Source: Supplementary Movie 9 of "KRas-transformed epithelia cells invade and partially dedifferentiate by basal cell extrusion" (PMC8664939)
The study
The authors use the transparent epidermis of living zebrafish embryos as a model of a simple epithelium. They express the oncogene KRasV12 in scattered cells of the outer layer from the krt4 promoter, and film what becomes of those cells.

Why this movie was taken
To follow a KRasV12 cell together with its DNA over a long period. Top panel: EGFP marking KRasV12-expressing cells (green) and nuclei (red). Bottom panel: the same field in greyscale, showing mainly the nuclear signal. White and yellow arrowheads mark the same position in the two panels. The red label is probably the h2afva-mCherry histone reporter named for another movie; the exact KRasV12 construct, any p53 knockdown, the embryo's age and the microscope are not stated for this file. The printed clock runs from 00:00 to 43:36 h, about 6 min per frame over 437 frames. A scale bar is drawn, but its length is not given.

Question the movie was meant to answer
What happens to the marked green cell and its nucleus over the filming period, and does its position or shape change?

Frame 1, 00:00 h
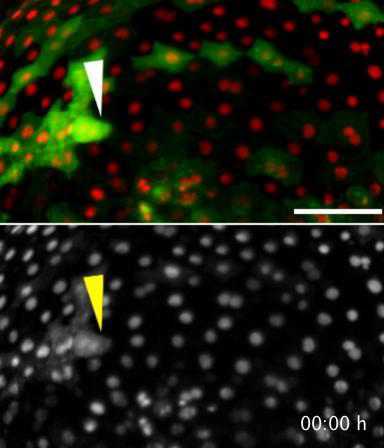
The embryonic zebrafish epidermis is a two-layered sheet: flat, tightly joined outer (periderm) cells, where krt4 is active, cover a basal layer resting on basement membrane. Together they form the barrier, and in such epithelia surplus or dying cells are normally squeezed out apically and shed without opening a gap. KRasV12 holds Ras signalling on, which can alter growth, survival, adhesion and cytoskeletal tension. The experiment asks whether a transformed cell stays in the sheet, is shed, dies, or leaves it in the other direction, into the body. The histone label helps tell these fates apart, since death should condense or fragment the chromatin.

At the start, KRasV12 expression is mosaic. Some EGFP-positive cells remain spread and angular among unlabelled neighbours, while others crowd into a cluster. The marked cell sits at that cluster's edge, compact and blunt-ended, and its stronger EGFP suggests a thicker cell, higher expression, or both. Its nucleus is hard to resolve, because a haze filling the cell body, probably EGFP bleed-through, masks the chromatin. Most surrounding nuclei are smooth and intact; a few bright, clumped ones elsewhere could be dying or overlapping cells. One projected view cannot show whether the marked cell bulges outward or inward.

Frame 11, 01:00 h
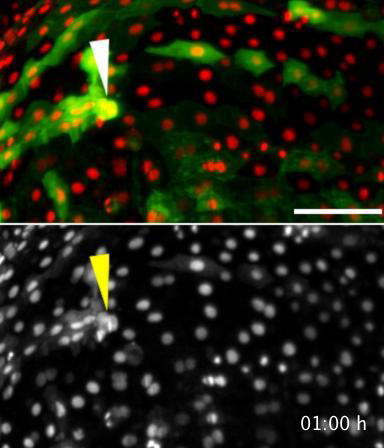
The marked KRasV12 cell has contracted, and most of that change is sudden. For about 48 minutes it stays elongated, its free end shifting between tapered and blunt while its other side remains joined to the cluster. By 01:00 it is a short, round, brighter body. Such fast shortening suggests actomyosin contraction with loss of spread area, since the same cytoplasm packed into a thicker cell would brighten without new EGFP synthesis. Neighbouring nuclei show no comparable change beyond the shared drift of the tissue.

The diffuse haze in its histone channel gives way to bright, uneven clumps. Chromatin may be condensing as the cell begins to die or enters mitosis, but crowding of the contracted cell over neighbouring nuclei could look similar. Rounding also fits the start of extrusion, though neither detachment nor direction is visible yet. Elsewhere, a fragmented, ring-like nuclear body has appeared, probably a dying or engulfed cell.

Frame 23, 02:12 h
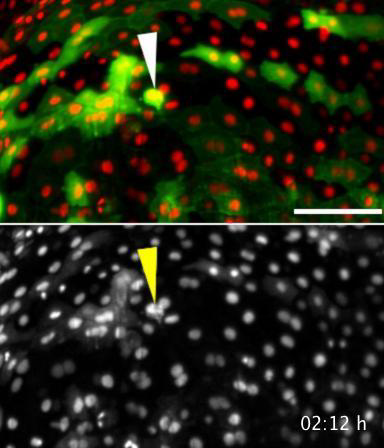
The marked KRasV12 cell has separated from its cluster and begun to move independently. A narrow gap opens behind it by 01:24. It stays close to the old contact, perhaps still tethered at 01:48, then shifts abruptly between 02:00 and 02:12 to lie beside a pair of unlabelled nuclei that barely move. This displacement exceeds the shared tissue drift, so the cell has probably lost most of its junctions and lies above or below the sheet; the projection cannot say which. Its smooth, round outline has also become irregular, with a short projection, which could be active protrusion or early blebbing.

Its histone signal stays bright and uneven, but no daughters form in over an hour, which weakens the mitosis reading. Clear nuclear fragmentation is not visible either, so death remains unproven. By contrast, a nearby spindle-shaped EGFP-positive cell divides: its nucleus becomes small and bright at 01:24, and two separate nuclei are present by 01:36. KRasV12 cells in this field therefore take different courses.

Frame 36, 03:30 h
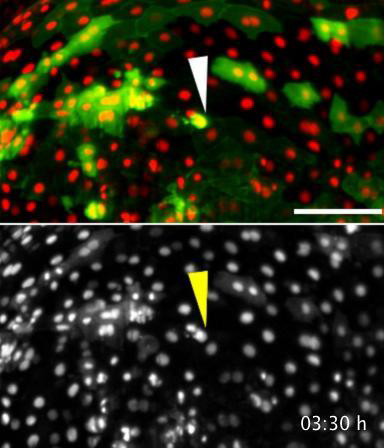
The marked KRasV12 cell parts from its cluster more lastingly and now seems to be losing material. The 02:12 separation was not final: by 02:24 the cell is back against the cluster, so it was probably still tethered. It stays close, round then oval, until about 03:06, then moves well clear by 03:18. By 03:30 it is smaller and trails EGFP-positive specks toward the cluster. Those could be apoptotic blebs, or torn membrane tethers. Its chromatin stays bright and compact, but an adjoining nucleus still blurs any fragmentation, so death is likelier, not proven. Depth remains unresolved.

The cluster changes too: its extended arm contracts by 02:24, and bright rounded bodies there become lumpy by 03:30.

A cell with little or no EGFP divides nearby. Its paired nucleus condenses at 02:54–03:00, splits into three or four compact bodies by 03:06, and these move apart as smooth, bright nuclei, which fits division of a two-nucleus cell better than death. Outer skin cells of larval zebrafish are known to divide without copying their DNA, sharing it unevenly [PMC10958491], so this may be normal skin growth. The two nuclei of the EGFP-positive cell that divided earlier share one broad, smooth outline, so its cytokinesis may be incomplete; paired nuclei are also common among the unlabelled neighbours.

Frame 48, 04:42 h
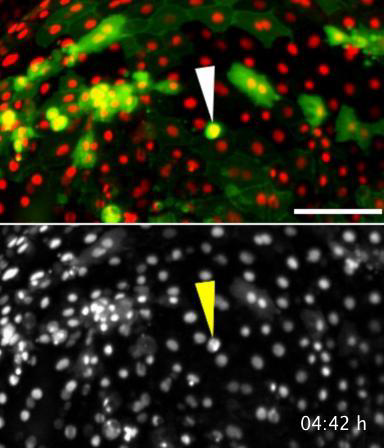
The marked KRasV12 cell has stopped travelling and recovered a smooth, round outline. It loses its irregular edge by 03:42 and is nearly spherical from 04:06, holding its place among neighbouring nuclei apart from shared drift. EGFP-positive specks stay behind near the cluster and become faint, as torn tethers or shed fragments would. Its nucleus, now clear of its neighbour, is one bright, compact, slightly uneven body. More than an hour without break-up weakens the ongoing-apoptosis reading of 03:30, though a dying cell can also round and persist. Its depth is still unknown.

The cluster is following a similar path: its spread part narrows, probably through contraction, while bright round cells pile up. One rounds at its edge by 04:06, and by 04:42 a small group lies clear of it, apparently derived from it.

Unlabelled cells nearby go on dividing: one bright, condensed nucleus is replaced by smaller ones on either side of its former place at about 03:48, and these relax into ordinary-looking nuclei.

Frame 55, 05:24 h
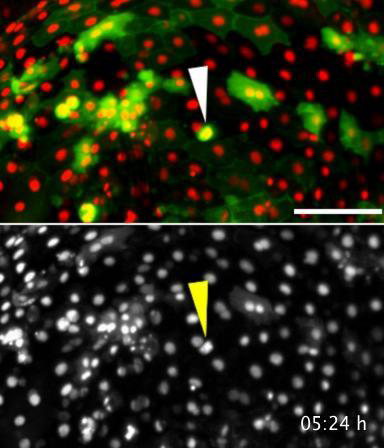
The marked KRasV12 cell persists as a compact, detached body but is not fixed in place. It stays nearly round for most of the interval, then by 05:24 lies closer to the adjacent unlabelled nucleus and looks slightly angular. The shift exceeds the shared drift, so the cell is probably weakly anchored, whether crawling or passively displaced. Its chromatin remains bright and uneven without clear fragmentation or daughters; depth is still unresolved.

Death now looks more likely at the cluster. Its tightly packed bright cells spread apart and some extend from its lower edge by 05:00. From 05:12, small histone-positive specks scatter there and persist, suggesting a nucleus has broken up by apoptosis, although its parent cell cannot be identified.

Farther away, a large round EGFP-positive body with dark holes travels past unlabelled nuclei, shrinks and becomes lumpier. It may be a dying, vacuolated cell or a phagocyte carrying engulfed KRasV12 material; bleed-through makes its histone pattern ambiguous.

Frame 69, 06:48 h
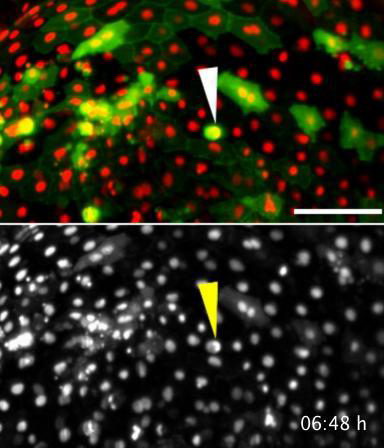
The marked KRasV12 cell remains a compact, detached body with little hold on its surroundings. Between 05:54 and 06:18 it pulls clear of the unlabelled nucleus it adjoined and ends nearer a different one, so that contact was not stable attachment. It is nearly round again, so the angular outline at 05:24 was transient. Its histone signal fills a rounded area with brighter patches near the rim. That could be partly condensed chromatin, although EGFP bleed-through may contribute. No break-up follows, so the cell may be viable or arrested. Depth is still unresolved.

The cluster keeps rearranging: its lower part reaches toward the outlying group by 05:54, then retracts. Two bright round cells meet its edge by 06:18, and by 06:36 one round body bulges below, suggesting labile contacts. Fewer histone-positive specks remain beneath it, consistent with debris clearance or dispersal. Elsewhere, two nuclei still share one EGFP outline, strengthening the case for incomplete cytokinesis.

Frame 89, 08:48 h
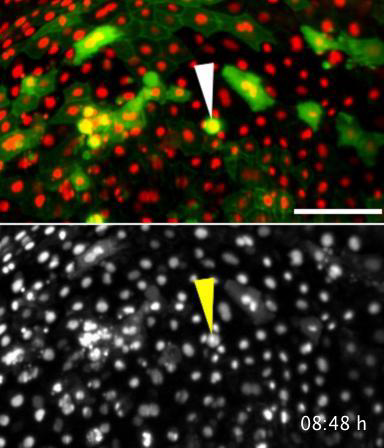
Rounded KRasV12 cells are moving over considerable distances while keeping hold of one another. The bright round group lying apart from the main cluster breaks into separate bodies by 07:06, strings out into a chain reaching the cluster by 07:30, and is packed into a small clump at the cluster's edge by 08:30. Flat EGFP-positive cells and intact nuclei remain where the group had been, so it probably travels above or below the sheet, with weak anchorage but persistent adhesion between its cells. Crawling and passive rolling both remain possible.

The marked cell survives as a compact, detached body. It shifts away from the cluster relative to its neighbours until about 08:00, then reverses, and by 08:36 has slipped back toward the cluster by about one cell diameter, past its 06:48 position among those neighbours. Such reversals do not fit simple drift with the tissue. Small histone-positive bodies crowd it by 08:48, but they could be neighbouring nuclei, so this is not proof of fragmentation.

The cluster's arm narrows behind a smooth, EGFP-positive ball without a distinct nucleus, perhaps a bleb or retracting cytoplasm.

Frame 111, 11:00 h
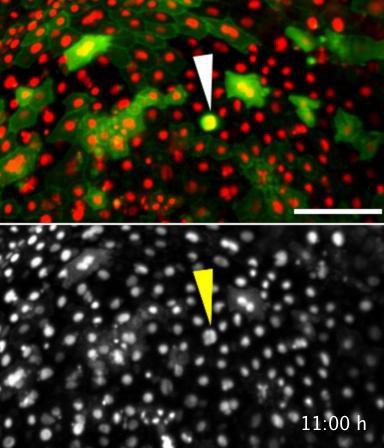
Bright, rounded KRasV12 cells leave the cluster and probably die. Three or four are clear of it by 09:12 and reach a small EGFP-positive cell by 09:30, while flat cells with intact nuclei stay behind. By 09:54 the travelling bodies are losing EGFP faster than histone signal. That would fit leakage from dying cells, or engulfment, since acid dims EGFP more than mCherry. By 11:00 only a small body with both signals is left nearby, so they may have been broken down, shed, or carried out of view. The cluster's smooth ball vanishes between 09:30 and 09:54.

A group of small bright nuclei that appears in the same area is better explained by division than as their debris. A paired nucleus among weakly labelled or unlabelled cells condenses at 10:36–10:48 and separates into a row of about four bodies by 10:54–11:00, as another paired nucleus did at 03:06.

The marked cell stays bright and round and shifts by less than its own diameter, so rounding and detachment have not yet committed it to the travelling cells' fate. Its chromatin is now one broad, uneven body, clear of the small bodies seen at 08:48, which were therefore probably neighbours. Depth remains unresolved.

The cell with two nuclei contracts lengthwise into an angular shape, still undivided.

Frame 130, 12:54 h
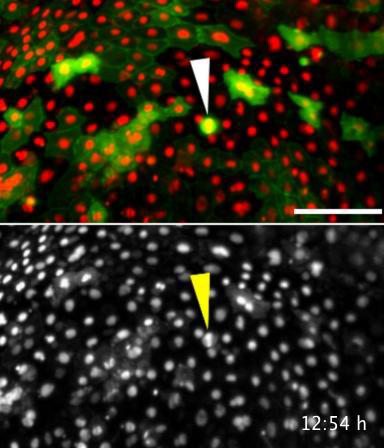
A second strongly EGFP-positive KRasV12 cell, beyond the cluster, divides. It has one compact bright nucleus at 11:18, and by 11:36 two nuclei lie at opposite ends with a waist between them. The waist persists to 12:54, so cytokinesis has begun, but abscission cannot be judged. The older binucleate cell has lengthened again, still without a furrow, so KRasV12 cells here differ in whether they complete division.

The marked cell stays round and almost stationary, apart from shared drift. Its histone signal remains uneven, with one bright patch, but small neighbouring nuclei now crowd it, so I would not call this fragmentation. Prolonged survival remains likely, with depth unresolved.

The cluster's bright bodies shift and partly merge in projection. The small nuclei produced by the division at 11:00 move apart among their neighbours, while an older ring of bright crescents, present since about 01:00, persists beside them; only that ring looks like a dead or engulfed nucleus. By 11:36 a small EGFP- and histone-positive body sits beside the cluster and stays there. It may be debris or a phagocyte carrying some.

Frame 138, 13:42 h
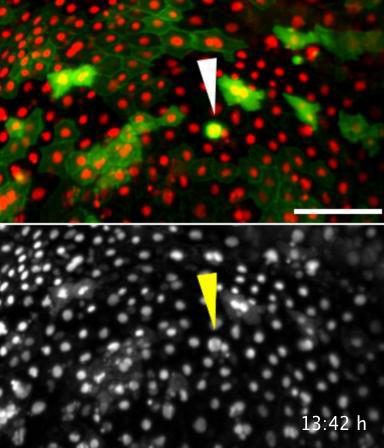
A small EGFP- and histone-positive body beyond the cluster is moving actively, like a phagocyte carrying the remains of a KRasV12 cell. It passes several epidermal nuclei by about 13:24, then reverses and by 13:42 lies blurred and less round against a group of clumped nuclei. Neighbouring nuclei share only a slow drift, so tissue movement cannot explain this path. Macrophages survey embryonic zebrafish skin and clear dying cells, but without a leukocyte marker a small motile KRasV12 cell remains possible.

The marked cell stays bright and round as the sheet drifts past it, and the gap to the cluster widens. This continues its weak anchorage, although passive displacement would look the same. Its histone signal looks elongated while a nucleus adjoins it, then becomes a broad disc beside smaller nuclei by 13:42, which again argues for overlap over fragmentation. Depth is unresolved.

The second dividing cell keeps its waist and two nuclei, so its daughters have not visibly separated about two hours after the nuclei did.

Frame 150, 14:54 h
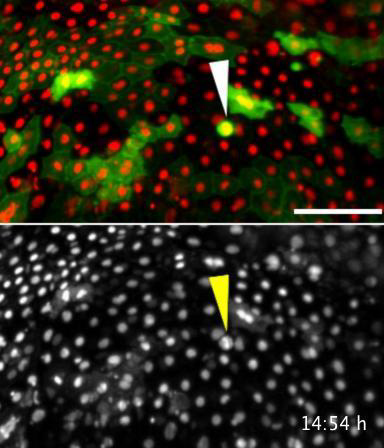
The marked KRasV12 cell slips again relative to the sheet and then settles. Most of its movement comes by 13:54, slowing until about 14:18, and takes it toward the older binucleate KRasV12 cell while nearby epidermal nuclei drift another way. It then roughly follows the tissue, suggesting intermittent rather than absent anchorage; crawling and passive displacement both remain possible. It leaves one adjoining nucleus and comes to lie beside others, so it probably occupies another plane, above or below. Its histone signal remains one bright body without fragmentation, supporting continued survival.

Meanwhile, a dim, flat EGFP-positive cell near the binucleate cell divides its chromatin: one nucleus at 14:42 is replaced by two close, compact ones at 14:54. Proliferation therefore continues among cells still in the sheet, though cytokinesis cannot be judged yet. The second strongly labelled dividing cell changes shape but keeps both nuclei in a joined outline. The possible phagocyte is no longer recognisable, so its identity remains unresolved.

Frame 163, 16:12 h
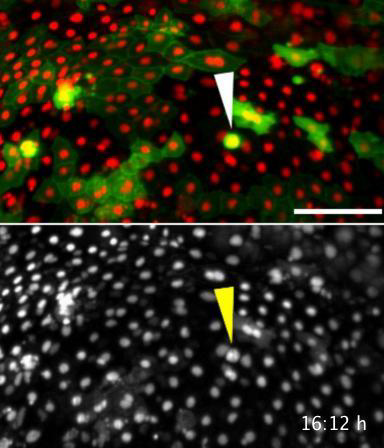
The strongly labelled KRasV12 cell that had been dividing now collapses, just as other motile cells reach it. Bright, elongated histone-positive bodies move in from about 15:06 and lie against it by 15:36. A round KRasV12 cell also appears abruptly among the tissue at 15:24, between two frames, so it probably comes up from another plane or moves very fast. The dividing cell keeps its joined, two-lobed outline until about 15:36. By 16:12 it has contracted into a compact mass, leaving EGFP-positive specks and strands where its far end had been. The elongated bodies behave like leukocytes: in zebrafish larvae, neutrophils and macrophages are known to approach and engulf Ras-transformed skin cells [PMC3001901]. Without a leukocyte marker this stays a guess, and the order alone does not show that they cause the collapse. The specks could be torn adhesions, blebs or bitten-off fragments. Chromatin at the site becomes a bright, clumped mass that probably includes the arriving bodies, so neither fragmentation nor failed cytokinesis is established.

Both lobes are still present when the round cell arrives, so it is probably not a daughter. From about 15:54 it crosses the tissue to flat EGFP-positive cells, covering about four of its own diameters in 18 minutes, again suggesting weak anchorage or active migration.

The dim, flat cell's newly separated nuclei move farther apart, with an EGFP-positive boundary apparently between them, consistent with completed division. The marked cell stays round, drifting with the sheet, without clear chromatin break-up.

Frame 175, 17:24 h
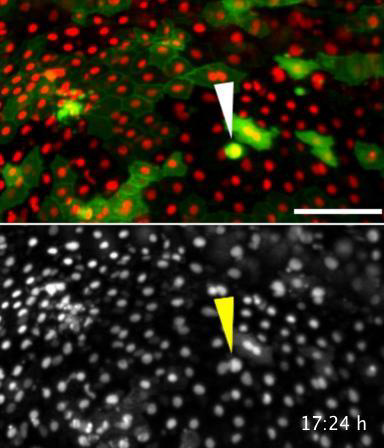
The strongly labelled KRasV12 cell that had begun dividing now looks to be dying after its collapse. Histone-rich material separates from its EGFP-bright mass by 16:36–16:48 and moves aside as a body with little EGFP. The remaining mass then shrinks and becomes ragged, while small histone-positive specks scatter through and around it by 17:24. This fits apoptotic break-up better than simple contraction. The departing body could be a phagocyte carrying chromatin, though passive dispersal is possible. Crowded neighbouring nuclei prevent assigning every fragment to this cell.

The round travelling KRasV12 cell crosses to another group of flat EGFP-positive cells and elongates briefly by 16:48. It rounds again by 17:00, then becomes smaller, dimmer and patchy within about 12–24 minutes. Death, engulfment or departure from the imaged depth could explain this. The intact flat cells around it show no comparable loss, so bleaching is unlikely.

The marked cell, by contrast, remains bright and round without clear fragmentation. The binucleate cell keeps both nuclei, broadens and comes closer to it.

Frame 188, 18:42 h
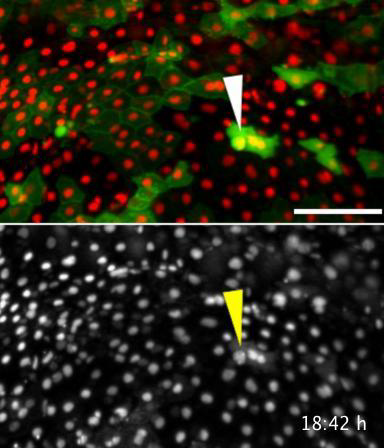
The dying KRasV12 cell is being reduced to a small remnant, with its debris apparently carried off in two directions. By 17:36 its ragged mass divides into an EGFP-rich part and a histone-rich part. The EGFP-rich part shrinks quickly to a compact body with little chromatin by 18:00, then changes little. The histone-rich part moves away, becomes elongated by 18:12, and nears a brighter patch of flat KRasV12 cells by 18:42, while the body that departed earlier moves the opposite way and leaves the field by about 18:06. Divergent paths through a slowly drifting sheet strengthen the case for phagocytes carrying debris. Elongated nuclei around the remnant could be leukocytes or stretched epidermal neighbours.

The marked cell stays round beside the binucleate KRasV12 cell until about 18:18. It then touches that cell and by 18:42 lies within its EGFP outline. Overlap in projection, renewed adhesion or the start of engulfment would all look like this. Its histone signal is still rounded, uneven and free of scattering fragments, but it begins to dim as contact is made, by roughly a sixth between 18:18 and 18:42, while its EGFP stays near the top of the display range. Depth is still unknown.

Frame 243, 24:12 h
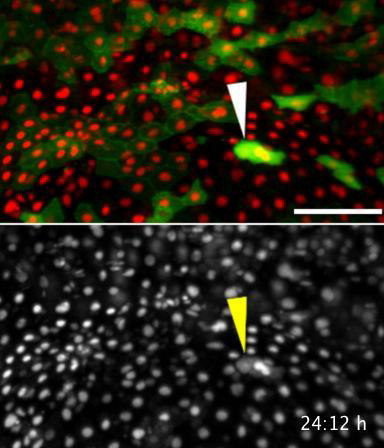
The marked KRasV12 cell has stopped wandering and stays joined in projection to the binucleate KRasV12 cell for more than five hours, the two drifting together. A chance overlap seems less likely after its earlier slipping, so renewed adhesion, partial engulfment or fusion all become plausible. Its histone signal has already lost about a third of its brightness by about 19:30, within roughly an hour of contact, and then levels off at a dim haze, little more than EGFP bleed-through could give. Its EGFP remains near the top of the display range and the neighbour's paired nuclei stay bright. The loss therefore comes early, while the cell is still a distinct round disc; that disc remains visible to about 21:30 and merges by 22:24 into one smooth lobe. The marked cell may be losing its chromatin without scattering fragments, as digestion inside another cell could do, although a nucleus shifted or shaded outside the imaged depth would look the same; survival is now less certain.

The other KRasV12 cell's EGFP-rich remnant dims from about 20:30 and is no longer distinguishable by 22:24, probably digested or shed. Flat EGFP-positive cells and nuclei occupy its surroundings without an obvious gap, consistent with a maintained barrier.

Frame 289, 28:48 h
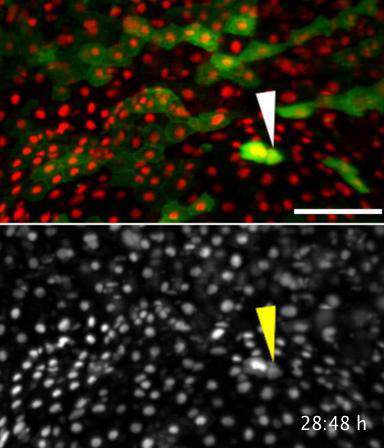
An EGFP-positive lobe forms at the far end of the binucleate KRasV12 cell, and two histories would give it. The marked KRasV12 cell may have slid along or beneath its partner; the arrowhead follows such a path from one end at about 26:24 to the other by 28:48. Yet no separate round cell can be seen crossing the middle: the brightest EGFP stays at the first end, and the far end is already drawn out as a dimmer tail before the lobe appears. Between about 28:00 and 28:48 that tail shortens and a round lobe with a notch behind it takes its place, so the binucleate cell may simply be pinching off its own end. Sliding would favour labile adhesion between cells in different planes; pinching would leave the marked cell merged with, or engulfed by, its partner. The lobe carries only a dim histone haze, whereas the paired nuclei lie together in the larger part, so whether it holds a nucleus remains uncertain.

A crowded patch of flatter KRasV12 cells forms a smoother, dome-shaped edge, with its nuclei more clearly separated. This probably reflects spreading or rearrangement; I see no clear division there. Surrounding nuclei mostly just drift.

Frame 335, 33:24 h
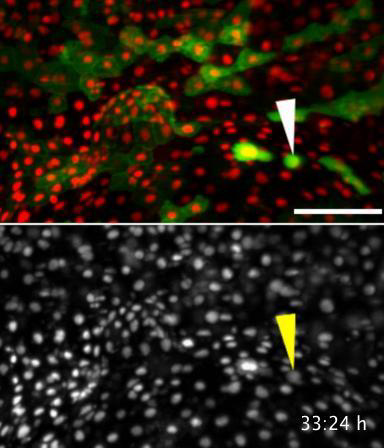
The marked KRasV12 body pulls away from the binucleate cell, first stretching their connection and then breaking it. The notch deepens by 29:36, an EGFP-positive neck lengthens through 31:06, and a narrow gap opens by 31:54 and widens steadily to 33:24. The neck stays with the binucleate cell as a tapering tail that becomes blunter, as an adhesion or membrane tether would when stretched and released. The binucleate cell follows the slight tissue drift while the marked body moves the other way, so crawling or displacement in another plane is likely. Depth remains unresolved.

The detached body is not simply the marked cell restored. It covers about a quarter less area than that cell did before contact and its EGFP is dimmer, while the bright chromatin stays with the binucleate cell. Its histone haze is only slightly stronger than in cytoplasm of similar EGFP brightness, which a faint nucleus or a thicker body could both explain. It could therefore be the original cell with degraded chromatin and lost cytoplasm, or an anucleate fragment pinched off by its partner; lasting fusion or engulfment is unlikely only in the first case. Its smooth, EGFP-bright outline shows no active blebbing.

Beside the domed patch, an elongated EGFP-positive cell shortens and its nucleus becomes rounder, probably through contraction.

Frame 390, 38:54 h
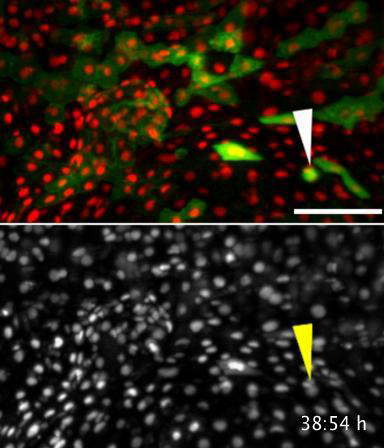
The marked KRasV12 body remains a smooth, rounded, EGFP-bright unit and travels independently of both the sheet and its former partner. It keeps almost the same place until about 36:12, then moves faster, especially after 38:00, to lie beside an elongated EGFP-positive cell. Nearby nuclei and the binucleate cell drift the opposite way, so it is at most weakly anchored; crawling and passive displacement both remain possible. It also becomes smaller, its projected area falling by about a fifth while its EGFP brightness holds, as slow shrinkage or further rounding would do. Its histone signal stays hazy, and the brighter patch at its edge by 38:54 could be an overlapping neighbour's nucleus. A viable cell and an anucleate fragment therefore remain unseparated, with depth unresolved.

The binucleate cell, freed from this contact, draws out into an angular, pointed shape, probably by spreading and adhering at its ends. Its chromatin stays bright inside one undivided outline.

The contracting cell beside the domed patch shifts toward it and joins its edge by about 36:12, more than drift explains, suggesting traction through a retained contact.

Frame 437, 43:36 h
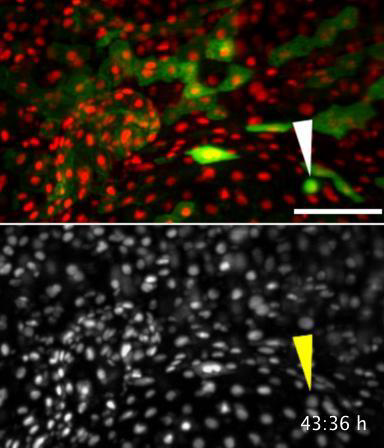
The marked KRasV12 body ends the recording smooth, round and still strongly EGFP-positive, so its cytoplasm has probably stayed enclosed by an intact membrane. It largely settles beside the elongated EGFP-positive cell, slipping slowly along it while nearby nuclei drift another way, as a weakly anchored body would. The brighter histone patch at its edge is gone, supporting a neighbour's nucleus as its source. Only a dim, rounded haze remains, which could be a faint nucleus or EGFP bleed-through. The body therefore shows rounding, detachment and long persistence without visible fragmentation, but neither its viability nor its inward or outward position is established.

The domed patch becomes more nearly circular, with nuclei aligned along its rim, suggesting a raised mound under tension, although a normal protruding structure could look similar. The binucleate cell, still undivided, and the tissue before it move closer to the mound; a small EGFP-positive cell between them elongates and nuclei crowd together, probably through local convergence or traction.

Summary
The zebrafish epidermis is a living barrier in which cells keep their place through adhesion and tension, and weakened or dying cells are normally removed without opening a gap. In other work, KRasV12 cells in this skin can extrude basally by pinching off their apical membrane, and most then die unless p53 is lost [PMC9618776]. In this mosaic, KRasV12 cells took divergent courses. The marked cell contracted into a round body by 01:00, stayed intermittently tethered to its cluster, and moved well clear by 03:18. It then persisted as a compact, weakly anchored body until it met a binucleate KRasV12 cell at about 18:18. Its histone signal lost about a third of its brightness within the next hour or so, by about 19:30, while EGFP stayed bright. A smaller EGFP-positive body separated from the far end of the pair by 31:54 and stayed smooth and round to 43:36.

Other KRasV12 cells divided (01:24–01:36 and 14:42–14:54), sometimes apparently without completing cytokinesis. Neighbours with little or no EGFP divided too: paired nuclei condensed and split into several at 03:00–03:06 and 10:36–11:00. One strongly labelled cell had begun dividing by 11:36, was reached by elongated, motile histone-positive bodies at about 15:36, collapsed by 16:12 and broke up by 17:24. Its EGFP-rich remnant was no longer distinguishable by 22:24, while motile bodies, probably phagocytes, seemed to carry debris away. Flat cells remained around these sites without an obvious gap, consistent with a maintained barrier.

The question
Partly answered. The marked cell's position and shape clearly change: it is elongated in its cluster at 00:00, rounded by 01:00, detached and compact at 05:24 and 13:42, and within its partner's outline at 18:42. The body ends round beside a different cell at 43:36.

Its nucleus is less certain. Histone signal is bright at 05:24 and 13:42, already dimming at 18:42, and only a haze by about 19:30 and at 43:36, with no visible scattering of fragments. Chromatin loss, nuclear dimming and an anucleate fragment remain possible. Identity from about 26:24 to 28:48 rests on the arrowhead: no separate cell is seen crossing its partner, whose own tail occupied the place where the final lobe formed. The projection cannot show whether the cell left inward or outward.

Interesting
1. The marked cell lost most of its distinct histone signal within about an hour of touching another KRasV12 cell, yet stayed EGFP-bright. It may have been partly engulfed, or have degraded or expelled its nucleus; the later body may instead be cytoplasm pinched from its partner. Dimming relative to EGFP: fairly sure; its cause and the later body's identity: low confidence. Test: photoconvert the cell, then image membrane and DNA in 3D with a viability reporter.

2. Cells with paired nuclei are common here, labelled or not, and some split into three or four nuclei. Larval zebrafish surface cells are known to divide without copying DNA [PMC10958491], so the KRasV12 cell that kept two nuclei in one outline from 01:36 need not show an oncogene effect. Splitting of paired nuclei: fairly sure; its link to that mode of division: low confidence. Test: membrane and midbody reporters with DNA content, comparing KRasV12 with krt4-driven EGFP controls.

3. Elongated histone-rich bodies arrived just before one KRasV12 cell collapsed (15:06–15:36), and others left it by divergent paths (16:36–18:42). Leukocytes are known to engulf Ras-transformed skin cells in zebrafish larvae [PMC3001901], so phagocytes may attack the cell as well as clear it. Arrival and departure: moderately sure; phagocyte identity and cause: low confidence. Test: image with mpeg1 macrophage and mpx neutrophil reporters, then deplete macrophages and see whether collapse and clearance are delayed, also testing epidermal neighbours as engulfing cells.

